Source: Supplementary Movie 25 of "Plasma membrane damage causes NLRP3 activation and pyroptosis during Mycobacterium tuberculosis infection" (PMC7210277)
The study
The authors use live imaging of human THP-1 macrophages to study how Mycobacterium tuberculosis and other agents affect cell membranes, the NLRP3 inflammasome and cell death.

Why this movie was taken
It tests a treatment aimed at lysosomes, without bacteria. Cells were loaded with TPCS2a, a lysosome-targeted photosensitiser, and exposed to 405 nm light before imaging. Galectin-3-mScarlet (magenta) binds glycosylated proteins normally hidden inside phagosomes or lysosomes and marks ruptured ones. mNeonGreen-ALG-2 (green) is a calcium-binding protein recruited to sites of plasma membrane damage. ASC-mIRFP670 (grey) gathers into a bright speck when an inflammasome assembles. Five panels show the same field: two magenta, two green, one grey. Magenta and green are each shown in TIRF (only about 100 nm nearest the glass) and widefield (cell interior); from appearance, TIRF is probably the left of each pair. Grey is widefield. The printed clock runs from 0.0 to 59.5 min, about 25 s per frame. Scale bar 10 µm.

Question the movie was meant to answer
Does the distribution of each of the three markers change after the light exposure, and if so, where and when?

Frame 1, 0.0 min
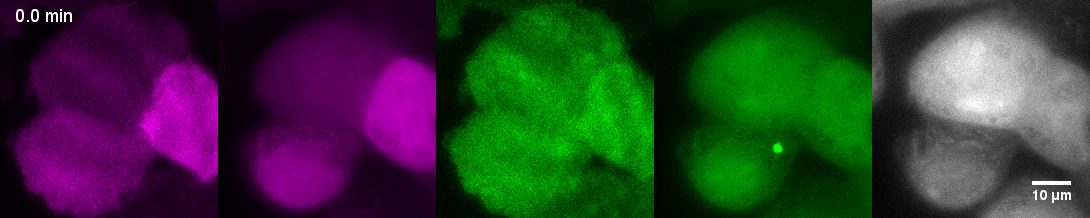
These human macrophages keep their digestive enzymes inside lysosomes, whose inner membrane face is lined with sugar-bearing proteins that cytosolic galectin-3 cannot reach while the membrane is intact. TPCS2a sits in lysosomal membranes, and 405 nm light makes it generate reactive oxygen that oxidises and ruptures them. In other work, lysosomal rupture can lead to potassium loss through the plasma membrane, which activates NLRP3 and gathers ASC into a single speck; it can also kill cells without an inflammasome. The three reporters therefore ask whether lysosomes break, whether the plasma membrane is damaged as well, and whether an inflammasome follows.

At the start, just after the light, the three main cells show no sign of widespread rupture. Galectin-3 is diffuse, and its higher level in one cell probably reflects stronger expression, since no puncta accompany it. ASC is also diffuse, with no speck. ALG-2 spreads through the cytoplasm and, a little unevenly, along the basal membrane, with soft brighter patches under the upper cell. One bright focus lies beside the lower cell's main body, with a much weaker counterpart in the presumed TIRF view, so most of it sits above the glass-facing membrane. Without matching galectin-3, it could be a calcium-rich site on an internal membrane, damage to the cell surface, or a pre-existing aggregate.

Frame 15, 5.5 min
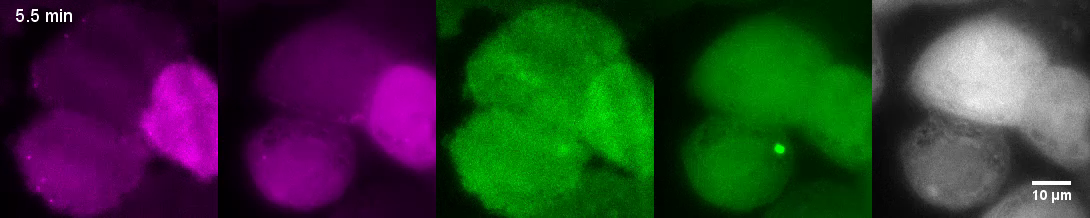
The first lysosomes are now breaking open. Galectin-3 begins to gather into sparse puncta at about 2.5 to 3.5 min, and by 5.5 min several sit at the outer margins of the upper and lower cells near the glass, with a few more in widefield where the cells meet. Most galectin-3 stays diffuse, so rupture is limited so far. The delay probably reflects oxidised membranes failing one by one, plus the time galectin-3 needs to accumulate on exposed sugars.

ALG-2 shows no clear matching puncta and no new patches on the basal membrane, so there is no sign yet of plasma membrane damage. Its original focus persists, and so does the weaker counterpart near the glass, so this structure reaches close to the basal membrane.

ASC has formed no convincing inflammasome speck. Dark vacuoles and a small, modestly bright spot stand out in the lower cell. The spot was present from the first frame, before any rupture, so it is not a response to it.

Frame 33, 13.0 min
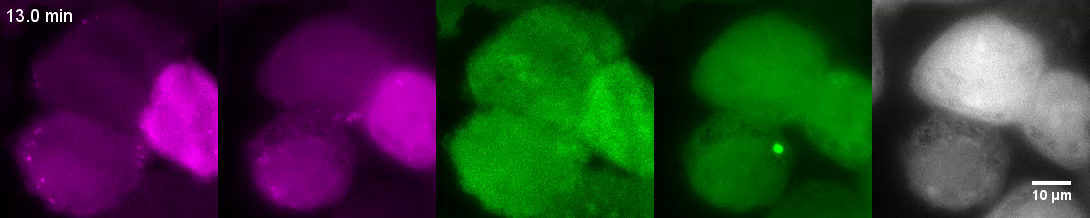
Lysosomes keep failing one at a time. Along the lower cell's edge facing the bright neighbour, galectin-3 puncta appear near the glass in sequence, the first by 8.0 min, a second by 10.0 and a third by 11.5. Those at the opposite margin persist and increase, and widefield shows more around the lower cell's periphery and where the cells meet. Staggered onset suggests that each lysosome crosses its own damage threshold, probably set by its photosensitiser load and oxidation. The bright neighbour is affected too: from about 10.5 min a widefield galectin-3 punctum emerges from its diffuse signal near its upper edge.

ALG-2 begins to gather weakly at that same site by about 12 to 13 min, just after galectin-3. In other work ALG-2 senses calcium escaping from damaged lysosomes and brings in repair factors [PMC10907313], so this may be local recruitment. Most ruptures gain no clear ALG-2, and the basal membrane gains no new patch. The old ALG-2 focus persists in widefield, with its TIRF counterpart still detectable.

The lower cell's dark vacuoles exclude all three reporters, so they are probably real membrane-bound compartments; whether they are swollen lysosomes is unclear. ASC remains diffuse, and the modest spot noted earlier has not developed into a speck: rupture so far proceeds without detectable plasma membrane damage or inflammasome assembly.

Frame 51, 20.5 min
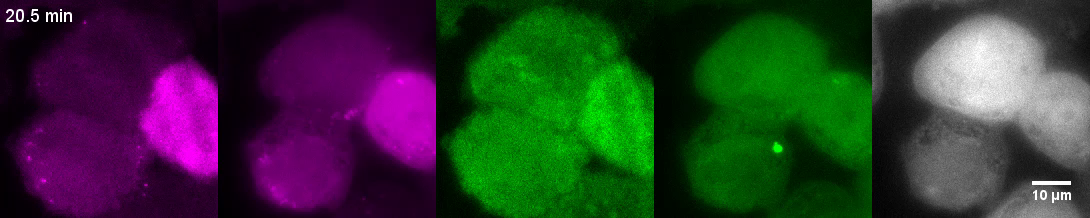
Lysosomal damage in the three main cells has slowed to a near-plateau. Galectin-3 stays on the lysosomes that ruptured earlier, at both margins of the lower cell and where the cells meet. Photosensitiser-generated oxygen species are short-lived, so the most heavily oxidised lysosomes have probably already failed. The lasting puncta suggest that these lysosomes have been neither cleared nor fully resealed. A late rupture is still seen: from about 17 to 18 min, galectin-3 puncta appear beneath what is most likely a dimmer fourth cell, just beyond the lower cell's edge. Rupture is thus not synchronous between cells.

In the bright neighbour, the damaged lysosome near the upper edge keeps gaining both galectin-3 and ALG-2. The ALG-2 focus by the lower cell persists in widefield, while its TIRF counterpart fades between about 13 and 16 min, probably as it moves away from the glass. The mottled basal membrane gains no spreading ALG-2 patch. The bright neighbour's glass-facing signal rises for both reporters with little or no widefield increase, as closer contact with the glass would produce.

ASC remains diffuse, and the lower cell's modest spot is dimming, unlike an inflammasome speck, which normally persists. The cells also keep their cytosolic reporters, so limited lysosomal rupture still occurs without detectable plasma membrane damage or inflammasome assembly.

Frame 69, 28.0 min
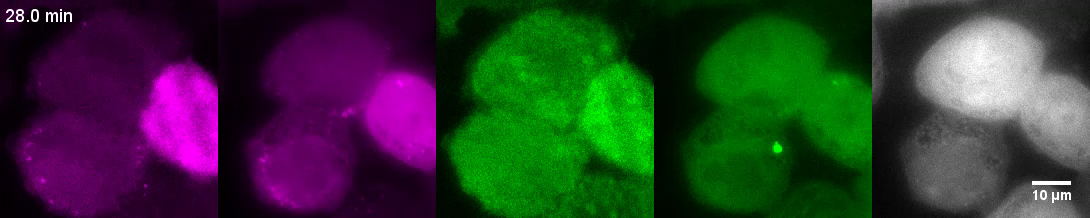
The system stays near its plateau: the lysosomes that ruptured earlier remain damaged, and few if any new ones break. Galectin-3 holds on the same puncta at both margins of the lower cell, where the cells meet and under the fourth cell. In the bright neighbour, galectin-3 on the upper-edge lysosome levels off while ALG-2 there still climbs slightly, which simple bleed-through would not produce.

In the lower cell, widefield now resolves the punctate periphery around a rounded central region, probably its nucleus, which becomes darker for ALG-2 and galectin-3 while the rim hardly changes. A small focus change or cell flattening could contribute. In the upper cell, however, a similar rounded region has turned from brighter to darker than its surroundings for ALG-2 only, with no such change in galectin-3 or ASC since the first minutes. ALG-2 may therefore be leaving a central compartment. The dark vacuoles show no convincing enlargement.

The old ALG-2 focus persists. Soft, rounded ALG-2 patches on the upper cell's basal side near the bright neighbour are becoming more distinct. They gain no galectin-3, so uneven membrane contact with the glass is likelier than fresh wounding. ASC remains diffuse, with no speck. About half an hour after the light, persistent lysosomal damage has not produced a detectable inflammasome here.

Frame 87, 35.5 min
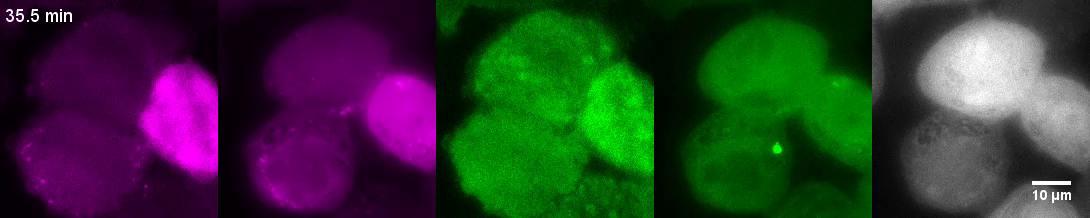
Lysosomal damage remains on its plateau, with the same galectin-3 puncta lining both margins of the lower cell and the site where the cells meet. Their persistence past 35 min suggests that exposed sugars stay accessible or bound galectin-3 is slow to leave; it cannot show whether those membranes have resealed. Some puncta at the lower cell's margin away from the neighbour are dimmer near the glass. The dark vacuoles show no clear swelling.

Widefield ALG-2 spots now overlie galectin-3 where the cells meet, at two sites near the bright neighbour's upper edge and, newly since about 30 min, deeper in that cell. Equally strong galectin-3 puncta in the lower cell carry almost no ALG-2, so bleed-through cannot explain them all. In other work ALG-2 senses calcium from damaged lysosomes and triggers recruitment of repair factors [PMC10907313], but ESCRT repair normally comes before galectin-3 [PMC7564661], so this late build-up may instead mark lysosomes that keep leaking.

The upper cell's rounded basal ALG-2 patches have grown clearly more distinct since 28 min without galectin-3 or spread, giving no clear sign of plasma membrane wounding. Widefield ALG-2 is now visibly lower in the lower cell's central region than around it. ASC remains diffuse, without a speck.

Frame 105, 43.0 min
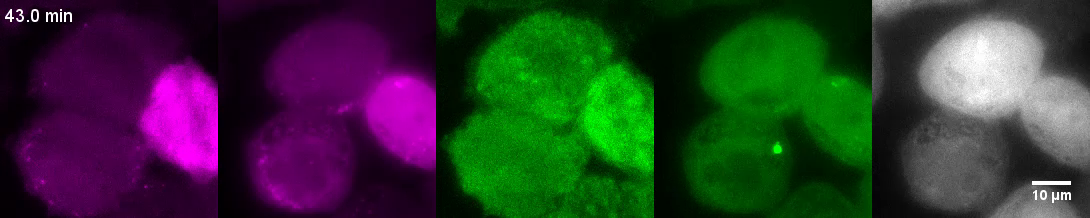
The system holds its plateau, with no new wave of rupture: the lysosomes that ruptured earlier remain galectin-3-positive. Puncta still line the lower cell's margins and the junction between cells, though those near the glass at the margin away from the neighbour are roughly half as strong as at their peak. The lower cell's diffuse galectin-3 near the glass falls too, more than in widefield, so its basal membrane is probably lifting slightly out of the TIRF layer. One further faint punctum appears beneath the fourth cell by about 42.5 min.

At the junction, faint widefield ALG-2 still overlies galectin-3. At the bright neighbour's upper edge, ALG-2 remains strong, while galectin-3 there has long been level. The upper cell's rounded basal ALG-2 patches persist without spreading. That cell's glass-facing footprint is drawing in at its free edges, so local changes in contact with the glass are a likely source of these patches. The bright neighbour's basal signals stay raised for both reporters, again suggesting close adhesion rather than wounding.

ASC remains diffuse. The upper cell's broad brighter regions persist throughout and do not condense, so they probably reflect cell thickness or organelle exclusion, not inflammasome assembly. The lower cell's vacuoles remain distinct, without convincing enlargement.

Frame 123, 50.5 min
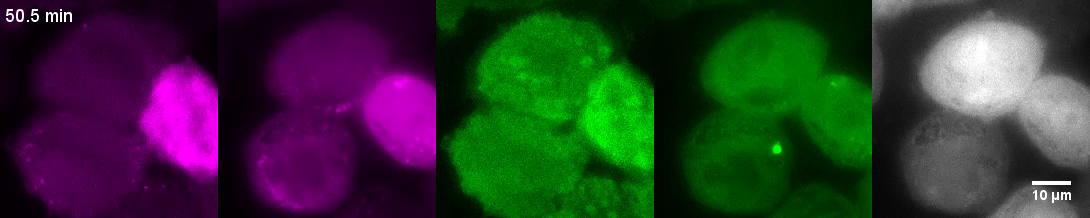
The system is still on its plateau: the ruptured lysosomes persist as galectin-3 puncta around the lower cell and where the cells meet, with no new wave of rupture. Near the glass, puncta at both margins of the lower cell are now fainter, including those facing the bright neighbour. The cell's diffuse galectin-3 dims there too, so withdrawal of the basal membrane from the TIRF layer is a likely cause, alongside slow galectin-3 loss.

ALG-2 at the junction weakens over these minutes while galectin-3 stays, as would fit local calcium falling or ALG-2 leaving before galectin-3. At the bright neighbour's upper edge the opposite holds: ALG-2 still brightens on a lysosome whose galectin-3 is level, so it probably gathers there rather than bleeding through. The upper cell's rounded basal patches stay distinct without spreading, giving no sign of progressive plasma membrane wounding, while its footprint continues to draw in at the free edges. The fourth cell's basal ALG-2 also becomes patchier and brighter, with no matching widefield rise, as closer contact with the glass would produce.

The lower cell's vacuoles look softer in ASC, again without swelling. ASC forms no speck, so roughly 50 minutes of lysosomal damage has still not triggered a detectable inflammasome here.

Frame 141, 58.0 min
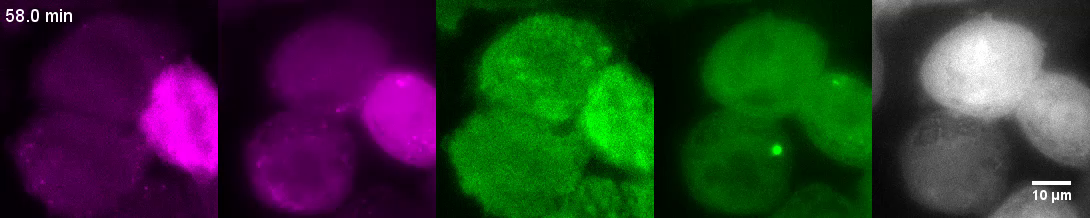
The system stays near its plateau, but a new lysosome still ruptures: from about 52 to 53 min a galectin-3 punctum appears close to the glass in the upper cell's footprint, beside the bright neighbour, and it lasts. It lies between the rounded ALG-2 patches rather than on them, so it does not identify them as damage. Galectin-3 still marks the lower cell's periphery and the junction between cells. Near the glass, the lower cell's puncta are fainter on both sides, along with its diffuse signal. Basal membrane withdrawal or slow galectin-3 loss could explain this, so it is not evidence of repair.

ALG-2 keeps its original focus, present before any visible rupture and therefore unlikely to be a response to it. The spots in the bright neighbour persist with galectin-3, and the upper-edge one is now at its strongest, so lasting local recruitment is likelier than bleed-through. At the junction, ALG-2 has almost gone although galectin-3 remains. The rounded patches under the upper and fourth cells stay in place.

ASC remains diffuse. Of the three markers, only galectin-3 redistributes widely, mostly within about 20 minutes, while ALG-2 changes are local or slow. In these few cells, limited lysosomal rupture thus occurs without detectable plasma membrane damage or inflammasome assembly; heavier damage might act differently.

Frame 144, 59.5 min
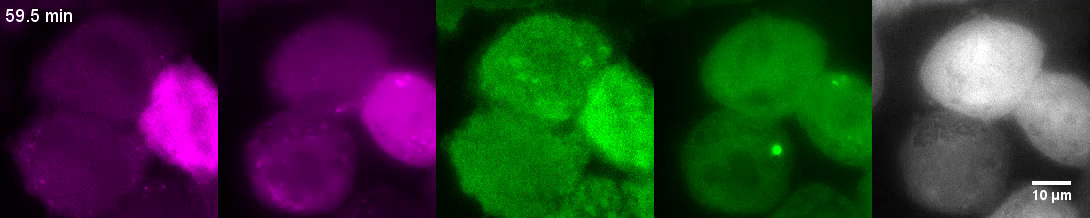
The system does not visibly change in this last minute and a half: the damaged lysosomes stay marked and no further ones break. Galectin-3 holds its puncta around the lower cell and at the cell junction, and the recent punctum beneath the upper cell persists. The lower cell's glass-facing puncta toward the bright neighbour remain detectable but weak, in line with the gradual dimming before.

ALG-2 keeps its pre-existing focus and its spots on galectin-3-positive lysosomes in the bright neighbour. The upper cell's basal patches vary slightly without spreading, as uneven contact with the glass would produce. ASC is still diffuse, and no cell loses its cytosolic reporters abruptly or swells, so none shows signs of lysis. The lower cell's widefield signals do end below their starting level for all three reporters, mainly over its centre, which probably reflects thinning, focus or bleaching, although a slow leak cannot be excluded.

The hour therefore closes with lasting, limited lysosomal rupture uncoupled from detectable plasma membrane damage and inflammasome assembly. These few cells cannot exclude potassium loss too small to assemble ASC, or a response beginning later.

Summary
Lysosomes hide sugar-bearing proteins on their inner face. TPCS2a and light oxidise the lysosomal membrane, and rupture lets cytosolic galectin-3 reach those sugars. At 0.0 min galectin-3 was diffuse in these macrophages. Puncta appeared from about 2.5 to 3.5 min and were added one by one, mostly until about 13 to 18 min, around the lower cell, at the cell junction and in the bright neighbour. A few ruptures came later: beneath a dimmer fourth cell from about 17 to 18 min, and beneath the upper cell at 52 to 53 min. Many puncta lasted to 59.5 min, some dimming near the glass; whether the membranes resealed cannot be seen.

ALG-2 kept a focus that predated visible rupture. From about 12 to 13 min it also gathered on galectin-3-positive lysosomes in the bright neighbour, and more weakly and transiently at the junction. Soft basal patches, present early under the upper cell, sharpened between about 20 and 40 min without spreading. ASC stayed diffuse, and no cell lysed. In other work lysosomal rupture can activate NLRP3 through potassium loss; here the damage was probably too mild, or the response came later.

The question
Galectin-3 clearly redistributes: from diffuse at 0.0 min to lysosomal puncta at 5.5 and 13.0 min, then near-stable with a few late additions. ALG-2 changes locally: spots on damaged lysosomes from 12 to 13 min, strongest at the end in the neighbour but nearly gone at the junction by 58 min, and rounded basal patches under the upper and fourth cells. It also falls slowly in the central regions of the upper and lower cells. None of this resembles the abrupt, intense basal ALG-2 patch in the same study's silica movie. ASC forms no speck in any frame, whereas the study's nigericin movie shows one plainly.

The movie answers clearly for galectin-3 and ASC in these cells, and partly for ALG-2, because the patches are ambiguous. It cannot prove that light caused the rupture: few cells are seen, without an unlit or photosensitiser-free control, and widefield focus changes early.

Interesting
First, ALG-2 joins damaged lysosomes in the bright neighbour. Bleed-through is unlikely: galectin-3 there levels off by about 25 min while ALG-2 keeps rising, and comparable galectin-3 puncta in the lower cell carry almost none. ESCRT repair normally precedes galectin-3 [PMC7564661], so this late growth may mark lysosomes that keep leaking calcium; confidence is moderate. Image an ESCRT-III protein and LAMP1, with calcium chelation and single-colour controls.

Second, rupture differs between cells in number and timing. The vacuolated lower cell gains many more puncta than the upper cell, and the latest ruptures come tens of minutes after the light. Photosensitiser load, lysosome number or slow lipid peroxidation could explain this. Measure TPCS2a and lysosome load per cell before light and relate them to puncta.

Third, widefield ALG-2 falls in a rounded region of the upper cell, probably its nucleus, from slightly above its surroundings to about 10% below by 35 min, while galectin-3 and ASC there change little after the first minutes. Redistribution out of the nucleus is possible, but thickness and focus complicate it; confidence is low to moderate. Test with a nuclear marker, confocal sections and unlit cells. The upper cell's footprint also draws in by about 3 to 4 µm at its free edges, so its basal patches may be adhesion; a membrane-dye TIRF reference and an impermeant dye would separate that from small lesions.

